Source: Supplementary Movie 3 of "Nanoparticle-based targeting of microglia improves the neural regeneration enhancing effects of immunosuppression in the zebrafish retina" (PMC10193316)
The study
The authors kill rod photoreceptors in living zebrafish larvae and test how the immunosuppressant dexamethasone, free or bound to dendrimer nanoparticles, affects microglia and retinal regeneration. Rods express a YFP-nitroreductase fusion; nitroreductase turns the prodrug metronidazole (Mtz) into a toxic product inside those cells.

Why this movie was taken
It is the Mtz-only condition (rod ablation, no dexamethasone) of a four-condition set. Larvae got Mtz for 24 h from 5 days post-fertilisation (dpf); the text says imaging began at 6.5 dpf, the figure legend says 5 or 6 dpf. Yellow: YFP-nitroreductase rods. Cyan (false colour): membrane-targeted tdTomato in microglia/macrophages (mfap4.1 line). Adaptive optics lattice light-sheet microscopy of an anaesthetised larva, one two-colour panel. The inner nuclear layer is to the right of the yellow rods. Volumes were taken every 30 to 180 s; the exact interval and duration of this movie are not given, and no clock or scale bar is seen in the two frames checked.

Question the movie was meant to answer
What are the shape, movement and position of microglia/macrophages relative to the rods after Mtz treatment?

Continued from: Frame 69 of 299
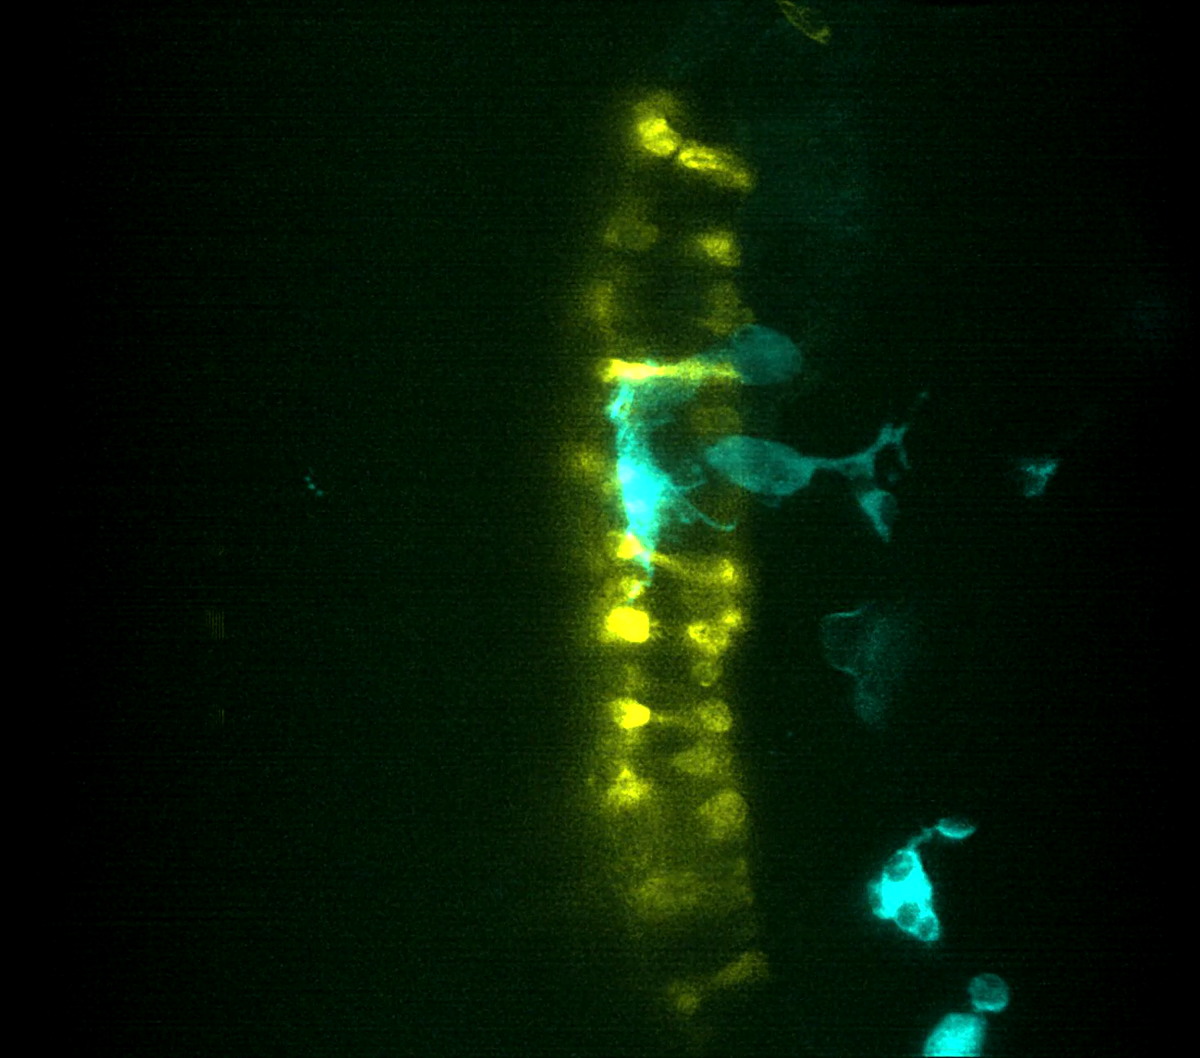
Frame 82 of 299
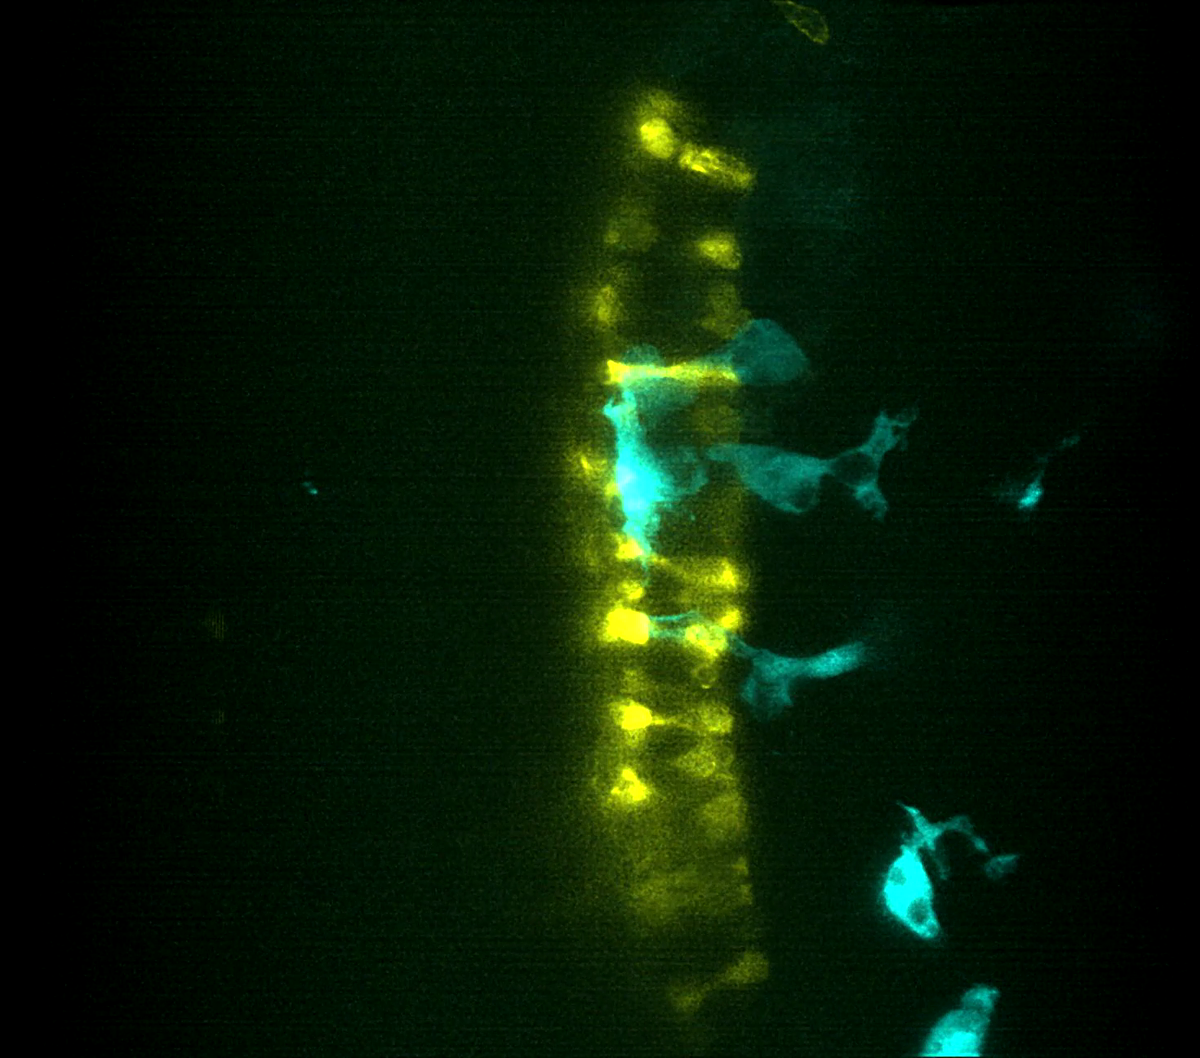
A further macrophage now reaches the rods, so recruitment from the inner retina is continuing. The faint, membrane-edged cell shrinks and drops out of the plane. A small profile then appears nearer the rods, and one volume later a branched cell sits at their inner edge, sending a thin, forked process between a rod's soma and its bright outer clump. This is probably the same cell moving in, though another entering from a different depth would look similar. Both YFP structures persist, so this is contact, not proven uptake.

The resident phagocyte briefly extends past the stalked rod, withdraws, opens a large cup-like ring on its inner side and collapses it; no distinct YFP body is seen inside. Its hooked tip has pulled back from the small YFP body, which remains in place, weakening the nibbling idea.

Deeper, the vacuolated macrophage replaces its paddle with a branching arbor. Only two round spaces are now clear, so the third may have closed, fused or left the plane.

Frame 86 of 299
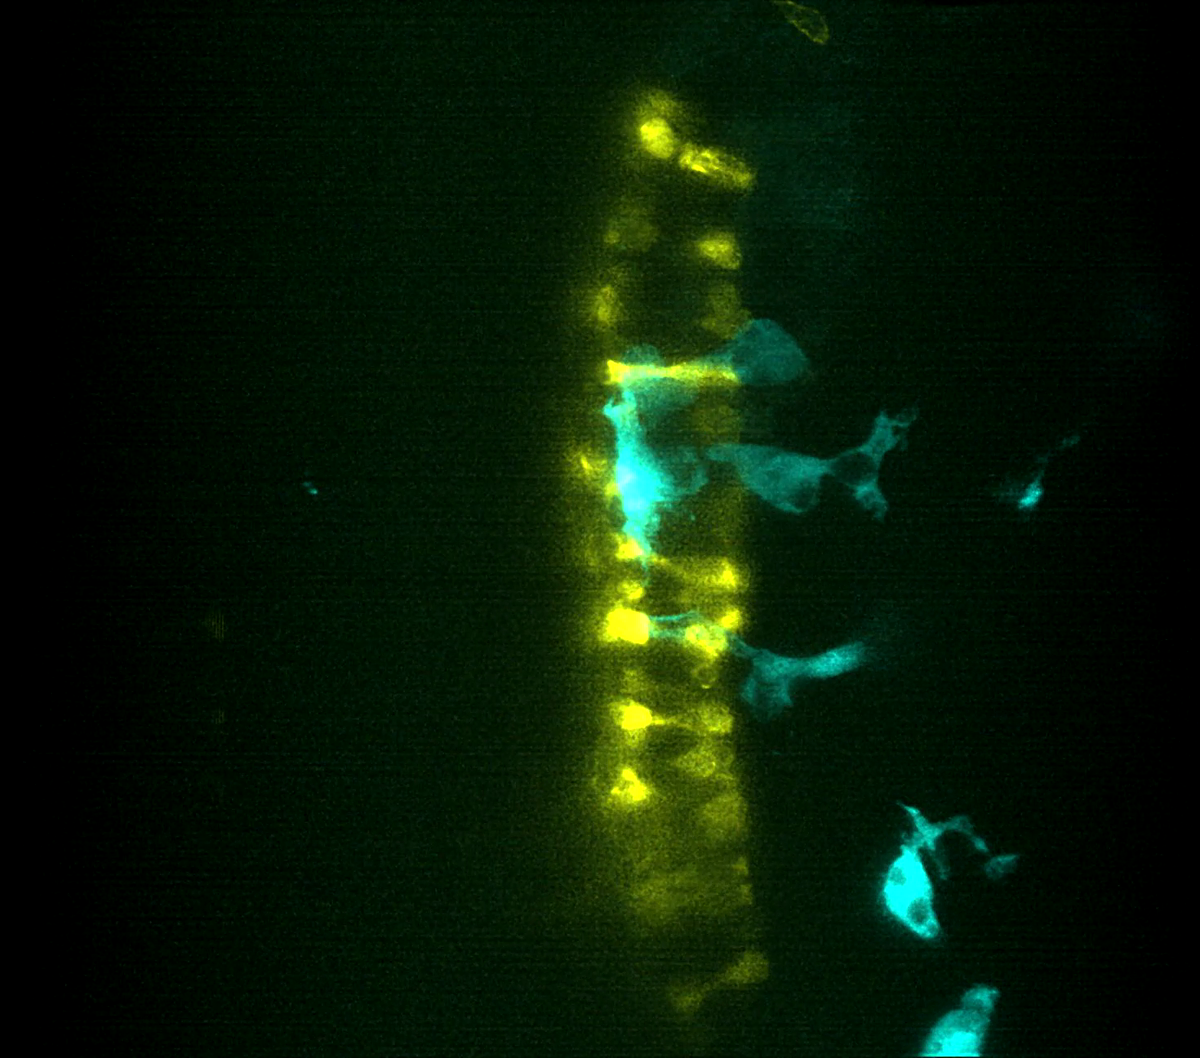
The phagocytes and rods show no visible change over this interval. The newly arrived macrophage still threads its forked process between a rod's soma and its bright outer clump, and both YFP structures persist. The resident phagocyte keeps its dense sheet just short of the stalked rod's outer end. Its neighbour keeps the dark, membrane-edged gap where its inner process branches, and the deeper vacuolated macrophage keeps its fine arbor and two clear round spaces.

Processes this thin were rebuilt between earlier volumes, so this is most likely one volume held over several movie frames rather than a pause in actin-driven probing. The newcomer's contact therefore still rests on a single time point. Later volumes must show whether it withdraws, as the resident cells repeatedly have, or whether YFP is lost or carried inward, which would support uptake.

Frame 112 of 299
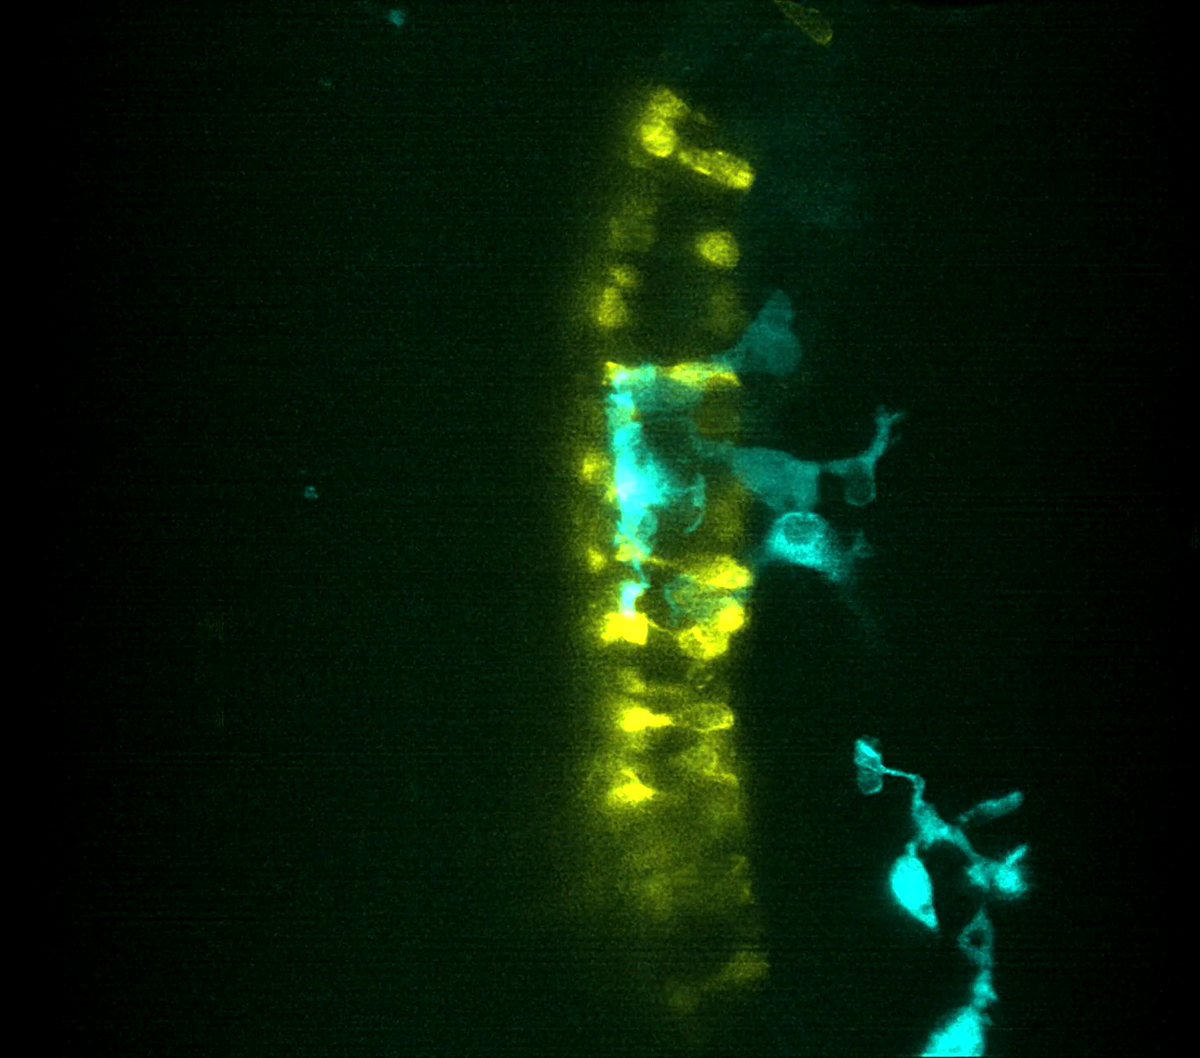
The newly arrived macrophage moves in and out of the rod layer from one volume to the next. It first spreads between the rod somata and their outer clumps, then lies mostly just inside them with a thin process outward, then packs in among the somata, leaving a thin tail in the inner retina. One volume later a labelled body straddles the inner edge of the rods, then rounds up just inside them around a ring-edged space. This is probably the same cell, though a neighbour entering the plane could look similar. The space holds no visible YFP and may be its nucleus. The somata keep their YFP, so even this deep entry shows no bulk engulfment; faint membrane has since reappeared between them.

Outer YFP does decline. The stalked rod's clump, where the resident's sheet reaches it, loses about a third, leaving a thin, continuous YFP neck to its soma. The small YFP body dims by about a quarter as the resident's beaded process passes it to reach the large clump. Nibbling could explain this, but so could a slow shift in optical section; the rim-bright soma, already a faint ring, also nearly vanishes.

Deeper, the vacuolated macrophage's round spaces fade as its arbor expands, with one long, loop-tipped branch toward the rods. A neighbour extends a ring-bearing process close to that arbor.

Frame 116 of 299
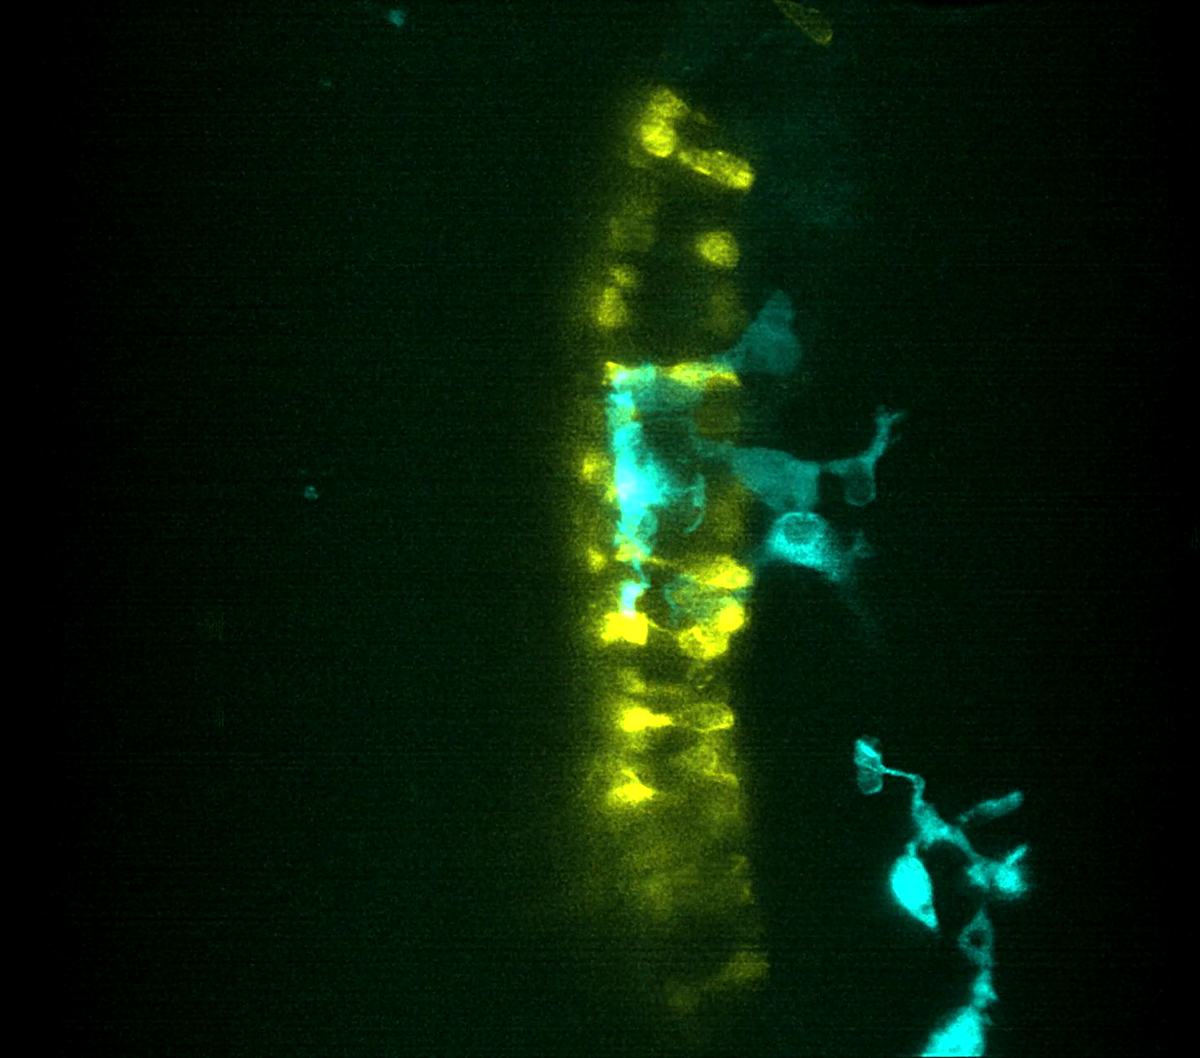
The phagocytes and rods show no visible change over this interval. The resident phagocyte still reaches the large outer clump with its beaded process and covers part of the stalked rod, the rounded cell just inside the rods keeps its ring-edged space, and faint membrane remains between the rod somata. Deeper, the arbor and its loop-tipped branch toward the rods are also unchanged.

Because such fine processes were rebuilt between earlier volumes, this is most likely one volume held over several movie frames, not a pause in actin-driven probing. The interval therefore cannot show whether the newcomer has finished backing out, or whether the fading outer YFP reflects nibbling or a shift in optical section. Loss confined to the clumps the resident touches would favour nibbling; similar loss in untouched rods would favour a shift.

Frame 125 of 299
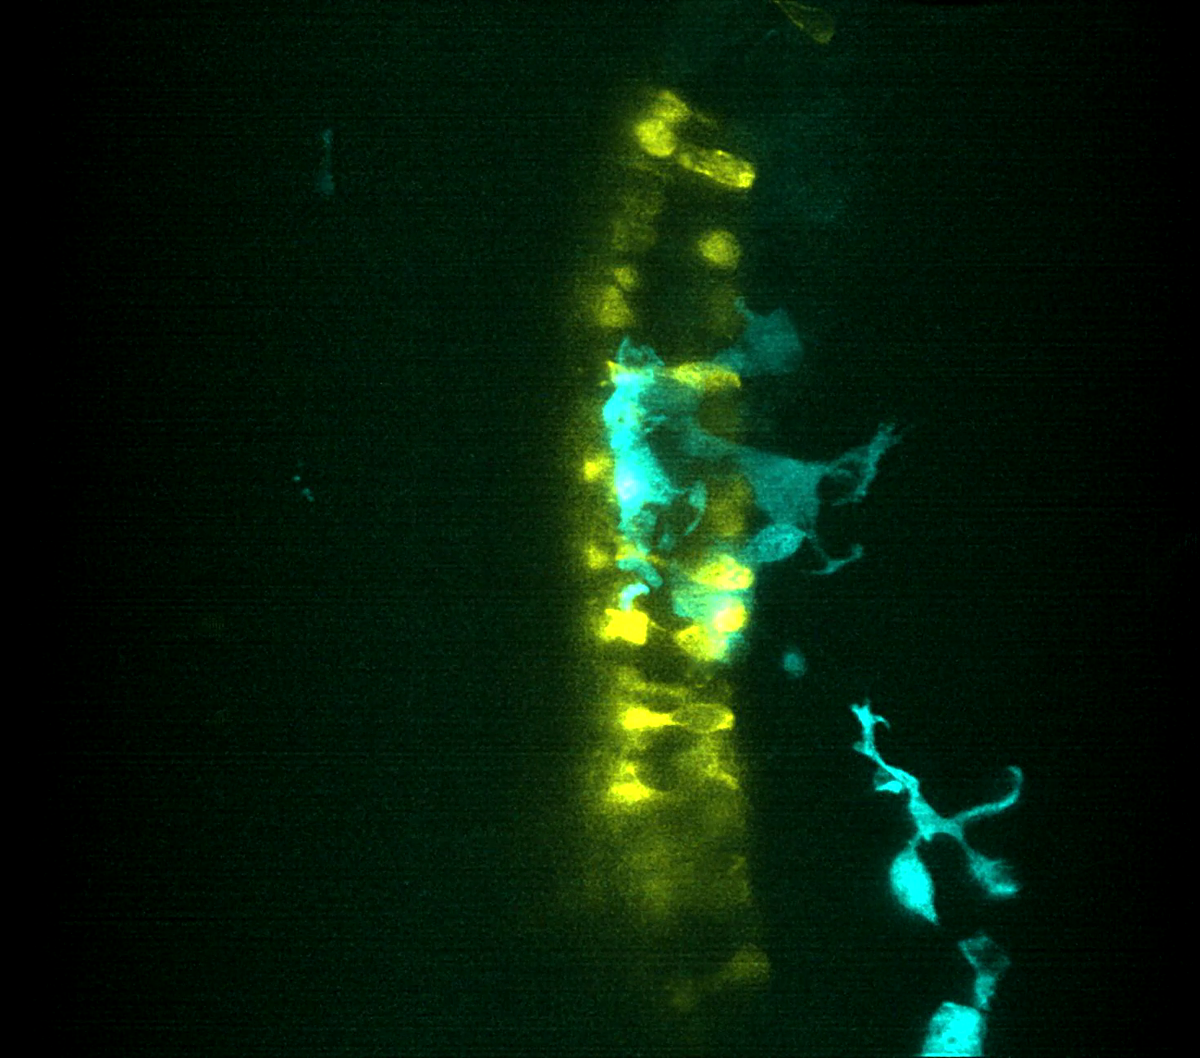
A macrophage is pushing back in among the rod somata, so the earlier reading that the newcomer was backing out now looks incomplete. The faint membrane between these somata first disappears, while the rounded cell just inside them brightens around its ring-edged space. Membrane then returns over two bright somata and becomes a dense patch, as the rounded cell dims and shrinks. This probably reflects cell contents flowing back into the rod layer, although a second cell entering from another depth would fit too. The somata keep their YFP, so the overlap still does not prove engulfment.

The resident phagocyte extends a spike past the stalked rod, retracts it, then spreads lobes over its outer end. That rod's YFP still runs as a thin neck from its narrowing outer clump to its soma, so the rod does not look severed. The resident's beaded process breaks into curved segments beside the persistent large clump.

Deeper, the arbor's rod-directed branch forks into two cupped tips, one toward the rods, then pulls them back to ragged stubs, while another branch curls into a hook: continued searching without arrival.

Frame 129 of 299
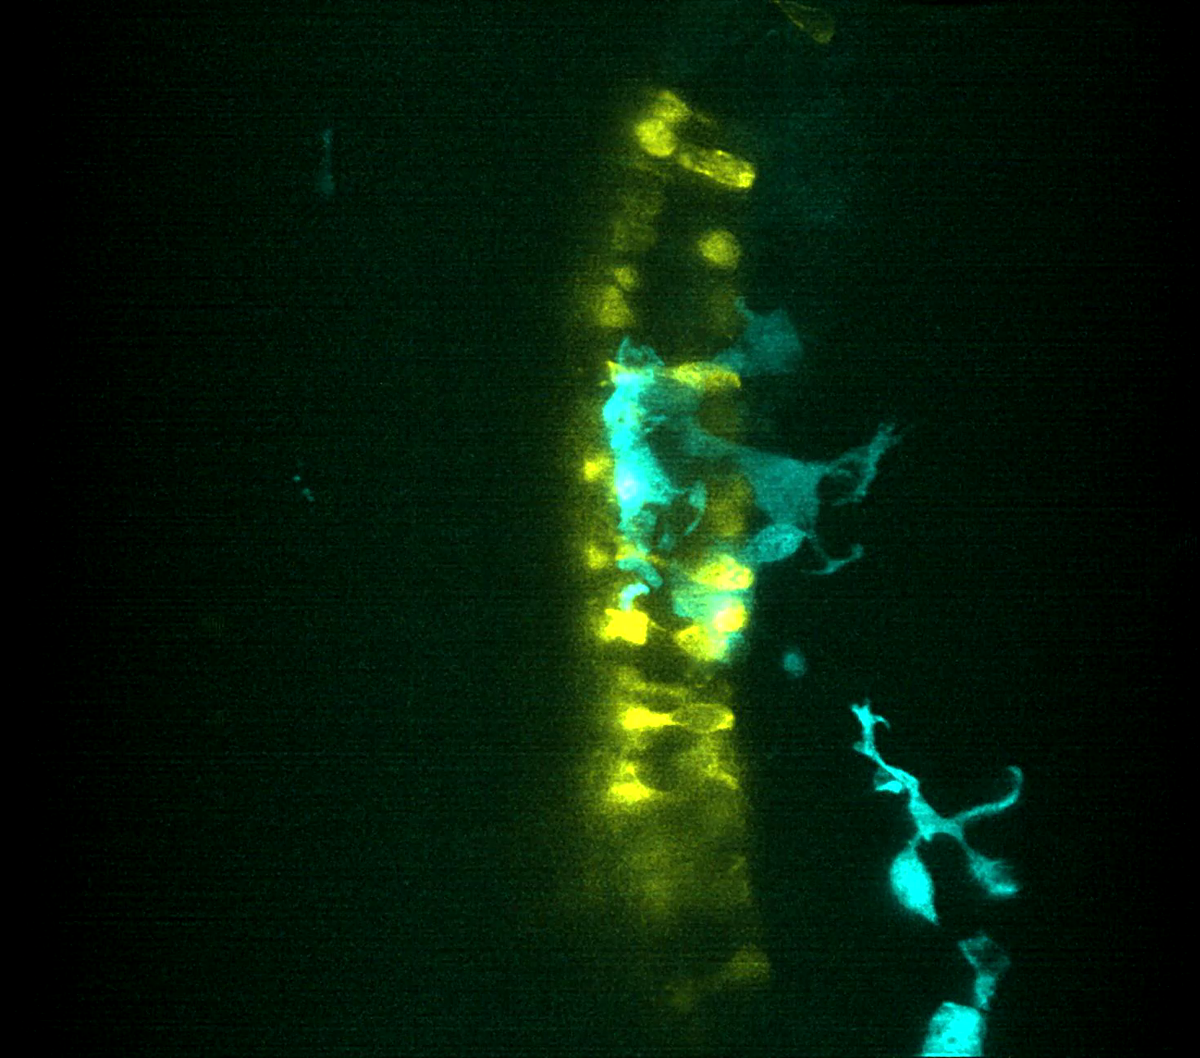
The phagocytes and rods show no visible change over this interval. The dense macrophage patch still covers the bright rod somata, with their YFP intact, and the shrunken rounded body beside them has neither emptied further nor refilled. The resident phagocyte keeps its lobes over the stalked rod's outer end and its curved segments beside the large clump. Deeper, the arbor keeps its ragged stubs facing the rods and its curled hook.

Processes as fine as these were rebuilt between earlier volumes, so this is again most likely one volume held over several movie frames, not a pause in actin-driven probing. The overlap with the somata therefore still rests on a single time point. YFP that later dims, fragments or moves with the macrophage would support uptake; somata left intact after it withdraws would point to another contact and release.

